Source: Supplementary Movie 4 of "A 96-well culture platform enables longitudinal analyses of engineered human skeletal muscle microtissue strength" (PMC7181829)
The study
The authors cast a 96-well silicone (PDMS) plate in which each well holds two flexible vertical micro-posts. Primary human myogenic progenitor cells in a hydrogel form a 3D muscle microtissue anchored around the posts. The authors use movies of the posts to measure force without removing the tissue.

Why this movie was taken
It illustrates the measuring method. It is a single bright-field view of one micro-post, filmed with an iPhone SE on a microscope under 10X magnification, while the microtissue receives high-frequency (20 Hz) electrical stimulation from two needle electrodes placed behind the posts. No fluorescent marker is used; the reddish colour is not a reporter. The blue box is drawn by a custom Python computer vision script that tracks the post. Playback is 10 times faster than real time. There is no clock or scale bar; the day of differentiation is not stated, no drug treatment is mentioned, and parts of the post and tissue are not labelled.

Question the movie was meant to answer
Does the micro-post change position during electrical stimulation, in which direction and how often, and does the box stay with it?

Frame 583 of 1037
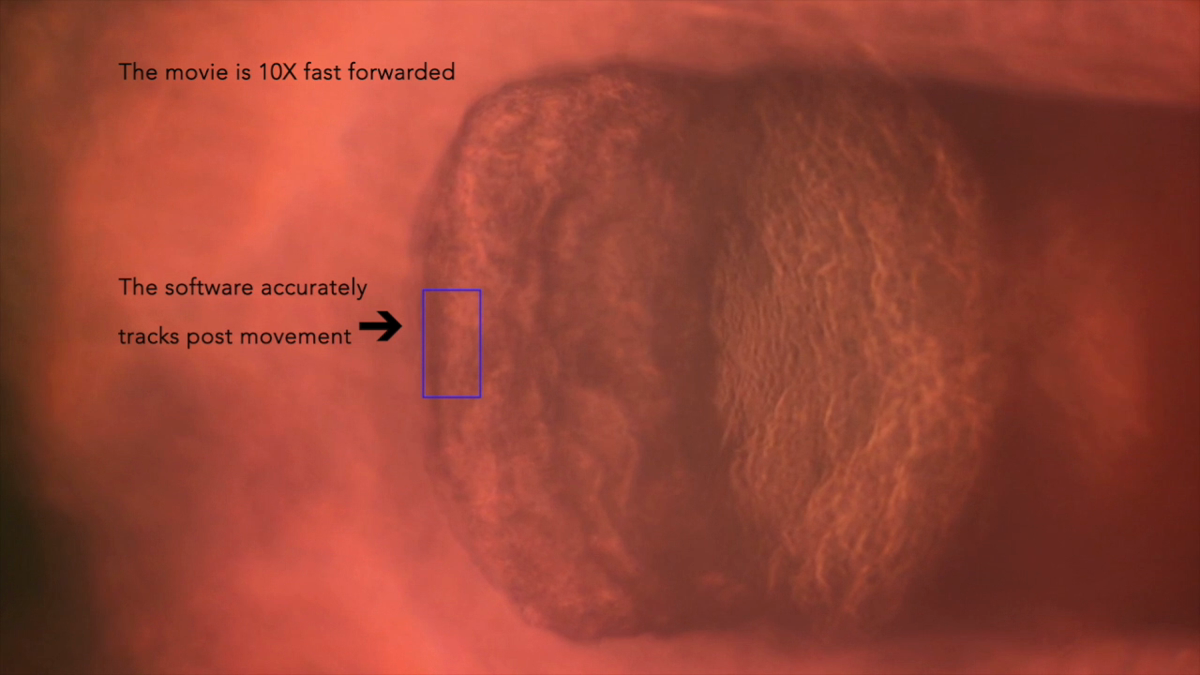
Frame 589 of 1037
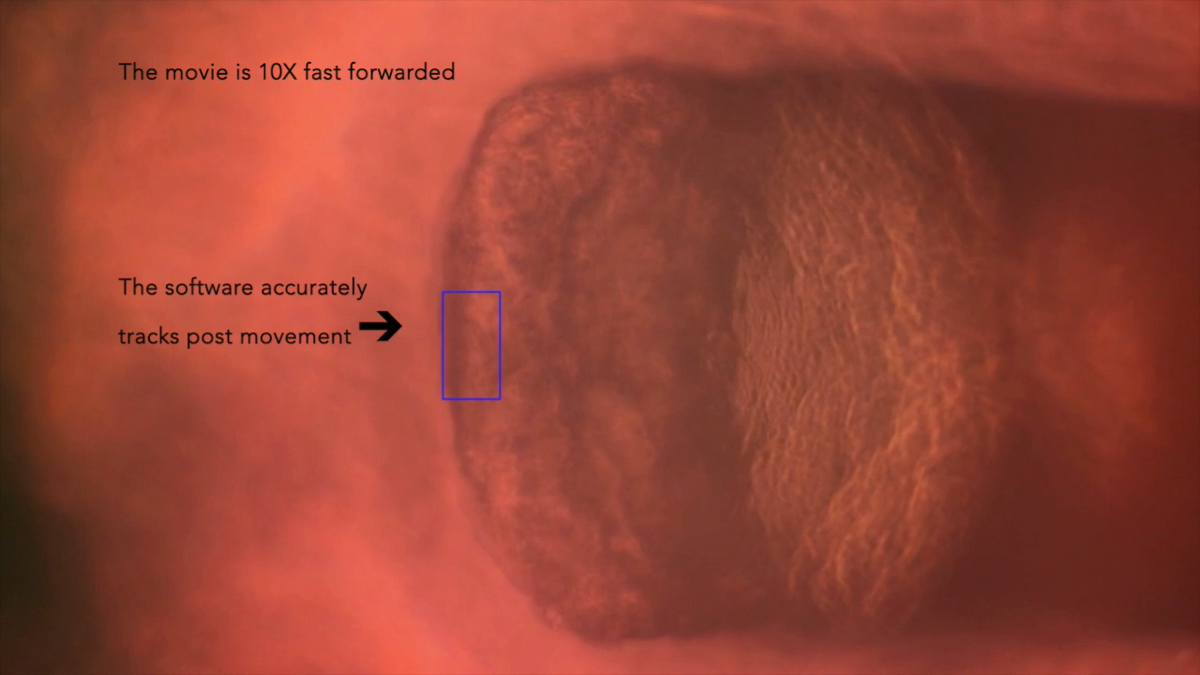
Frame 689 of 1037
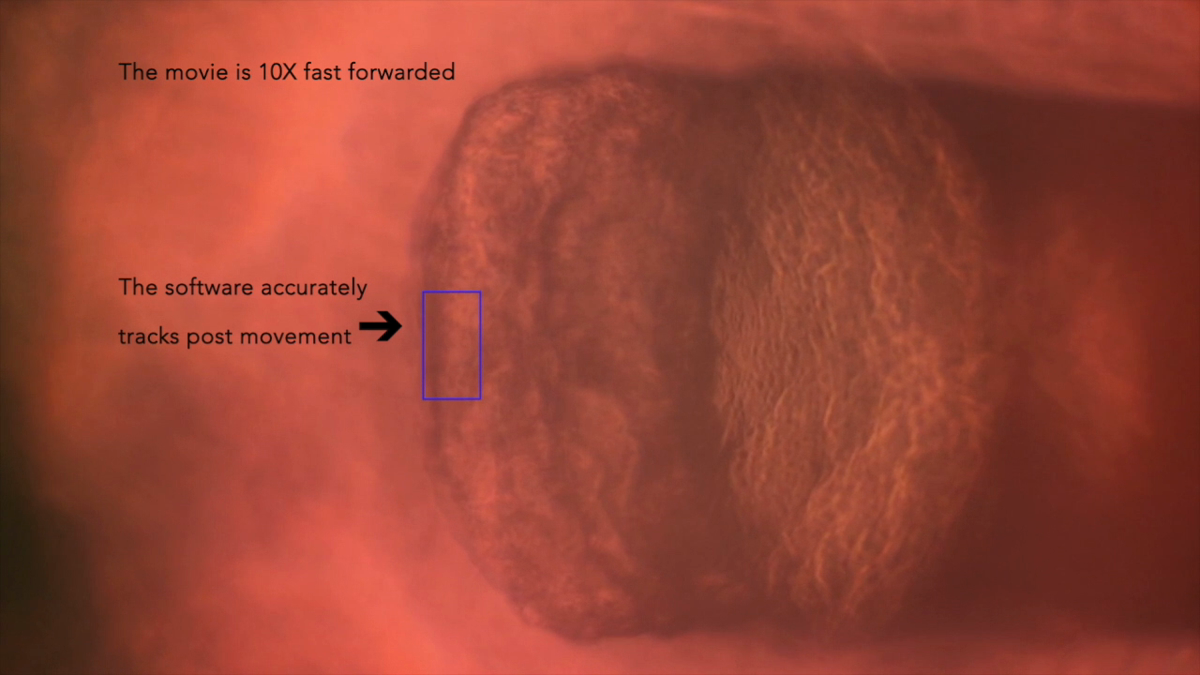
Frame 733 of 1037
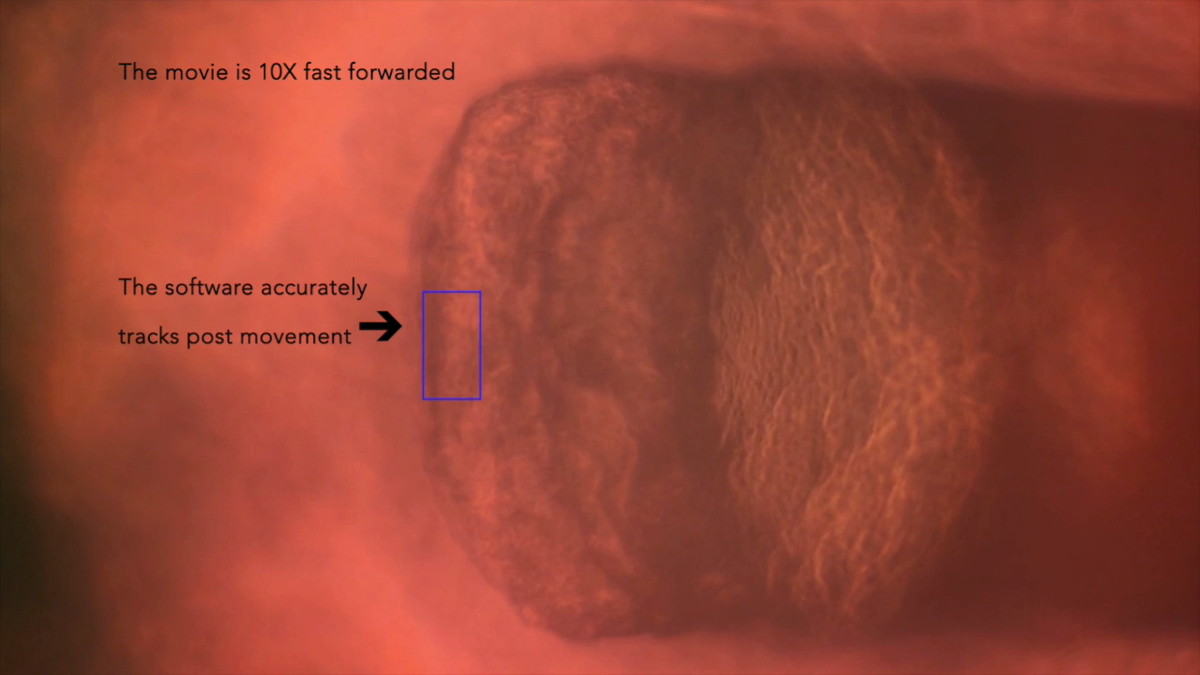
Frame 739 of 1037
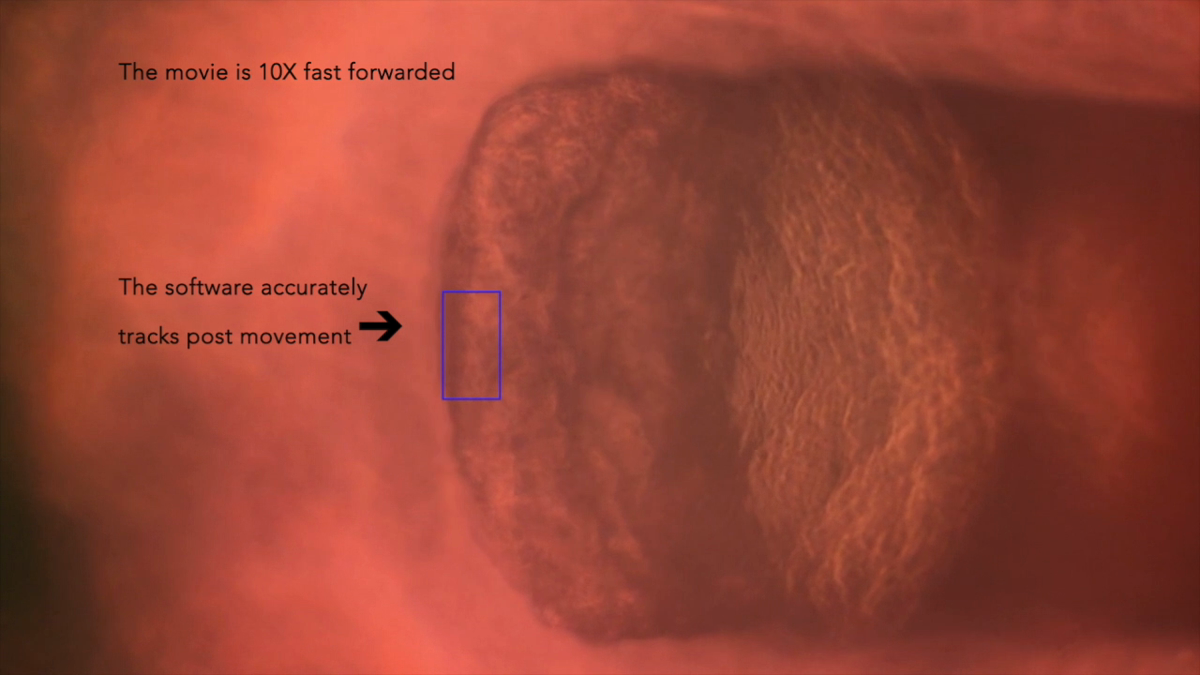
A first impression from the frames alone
The rise slows as a step, starting with the first strong pull that follows a small pull. The notes record two equally fast strong pulls with no small pull reported before them. The next three rise about a third or more slower, and each follows a small pull by about 9 to 14 frames. The slowing is closer to a step at the third pull than a steady slide. That raises the possibility that the small event conditions the tissue, for example by leaving the most excitable myotubes partly refractory, lowering releasable calcium, or taking up slack so the fast first part is blunted. Alternatively, one change in the tissue, such as depolarisation or calcium leak, could cause both the small pulls and the slower onset. Five pulls cannot separate coincidence from cause, and the conditioning idea is a guess.

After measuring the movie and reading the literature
Muscle pulls slow even without warning twitches
In this lab-grown human muscle the third to fifth stimulated pulls rise more slowly and follow small twitches, but an uneven movie clock exaggerates the step, and six of seven other tissues with no detectable twitches also slow, two of them at least as much.

What cannot be tested comes first: no movie delivers a deliberate weak pulse before a tetanus, and nothing records calcium or voltage in this tissue. Whether a small pull causes slowing is therefore untested.

What is seen: the tissue in Movie S4 pulls its post five times. Maximum rise speed is 5.67, 5.68, 3.93, 3.80 and 3.45 px/frame, and three of the five pulls (3, 4, 5) follow small pulls of 4-5 px by about 22, 16 and 18 frames. A tiny reversal also precedes fast pull two. Amplitude falls too; divided by it, slowing is about 20%.

The movie's clock exaggerates the step. The Movie S11 control looks like the same recording. Against it, S4 compresses the rise of pull two (2.19 S4 frames per S11 frame) and stretches that of pull three (2.61). The rise-time step shrinks from 28% to 10%, within error, while amplitude over rise time still declines: 85.9, 82.8, 67.0, 63.2, 53.4. S11 is coarsely sampled.

The useful comparison is with tissues lacking small pulls. In seven, no excursion exceeded 0.5% of amplitude in 28 rests, although an S4-like pull added to the same rests was found in at least 377 of 400 trials. Six of the seven still slowed by 14% or more in amplitude over time, and two by as much as S4. The S13 control has a similar step at pull three: 40.9, 39.2, 30.7, 29.6, 28.2. A small pull is thus not needed for slowing, or for a step.

Several results lean the other way. Only two of seven match S4. With amplitude removed, rise time lengthens by 15% or more in only two of seven, one poorly fitted; elsewhere lost amplitude accounts for most of the slowing. And both tissues with small pulls, S4 and S12 IGF-1, slowed by at least 25%. In IGF-1, pull five alone follows a small pull and is slower, but its decline had begun earlier. An added effect of small pulls is possible; nine tissues under different drugs and days cannot show it.

The best reading is run-down over repeated tetani, with spontaneous twitching appearing alongside. Both labels are inferences.

The paper reports spontaneous contractions and averages peak displacement. Fig. 3d and Supplementary Fig. 7 show deflection but no analysis of rise speed. The nearest opened paper, PMC11464147, reports loss of force over repeated tetani; PMC4337710 reports spontaneous twitching. What remains new is the coincidence in one recording, not a cause.

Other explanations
1. Small pull conditions the next tetanus (refractoriness, less calcium, slack): about 10%. For: 3 of 3 pulls with an evident small pull in S4 are the slow ones; S12 IGF-1 pull 5 alone follows one (4.5% of amplitude) and its 15-60% speed falls from 7.15 to 5.42. Both small-pull tissues slow 25% or more. Against: 6 of 7 tissues slow without one; IGF-1 amplitude/time was already falling before it (181, 180, 155, 139, 110); in S4 small pulls are wholly confounded with pull order.
2. One change (depolarisation, calcium leak) drives both: about 10% as a specific claim. For: small pulls come sooner after each tetanus onset (about 140, 136, 121 frames on the uneven S4 clock). Against: slowing without small pulls; nothing measured.
3. Movie clock alone: under 5%. For: 2.19-2.61 warp. Against: slowing persists on the S11 clock (0.73).
4. Raised starting point and smaller travel: contributes. Dividing by amplitude leaves about 20% of a roughly 31-39% speed drop.
5. Stray electrical pulses: not excluded, no stimulus record; small pulls continue after the last tetanus in S11 (frames 727, 742), which fits spontaneous activity better.

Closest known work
Nearest opened: PMC11464147 (passages): human engineered muscle loses about 50% force over 10 min of repeated submaximal tetani. Same: run-down with repetition. Differs: longer protocol, no small pulls. 
PMC4337710 (passages): human myobundles twitch spontaneously and contract to stimulation; no test in the passages read of a twitch slowing the next tetanus.
PMC7181829 (source, opened): same tissues, both phenomena filmed, not related to each other.
PMC6060763 (abstract opening only): early fatigue of mouse fibres; mechanism lead only.
Left as new: only the description that small pulls and slowing coincide in this recording.

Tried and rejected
Edge window was biased vertically by the drawn box and the upper background window jumped; unused. Raw maximum speed in other movies aliases with sampling every 3rd or 5th frame, so a template-stretch fit replaced it; that fit is poor for S12 control pulls 3-5, so its 15-60% speed is also given. First IGF-1 pull has a tracking outlier (peak 89 px). S5 day 7 is too small (pre-stimulus noise 1% of amplitude, excursions to 4.5%). S1 gave drift and small oscillations, no usable twitch shape. No reliable frame rate, so times are in frames. My first draft said S5 day 10 and 14 change little: they slow 17% and 14%, mostly through amplitude.

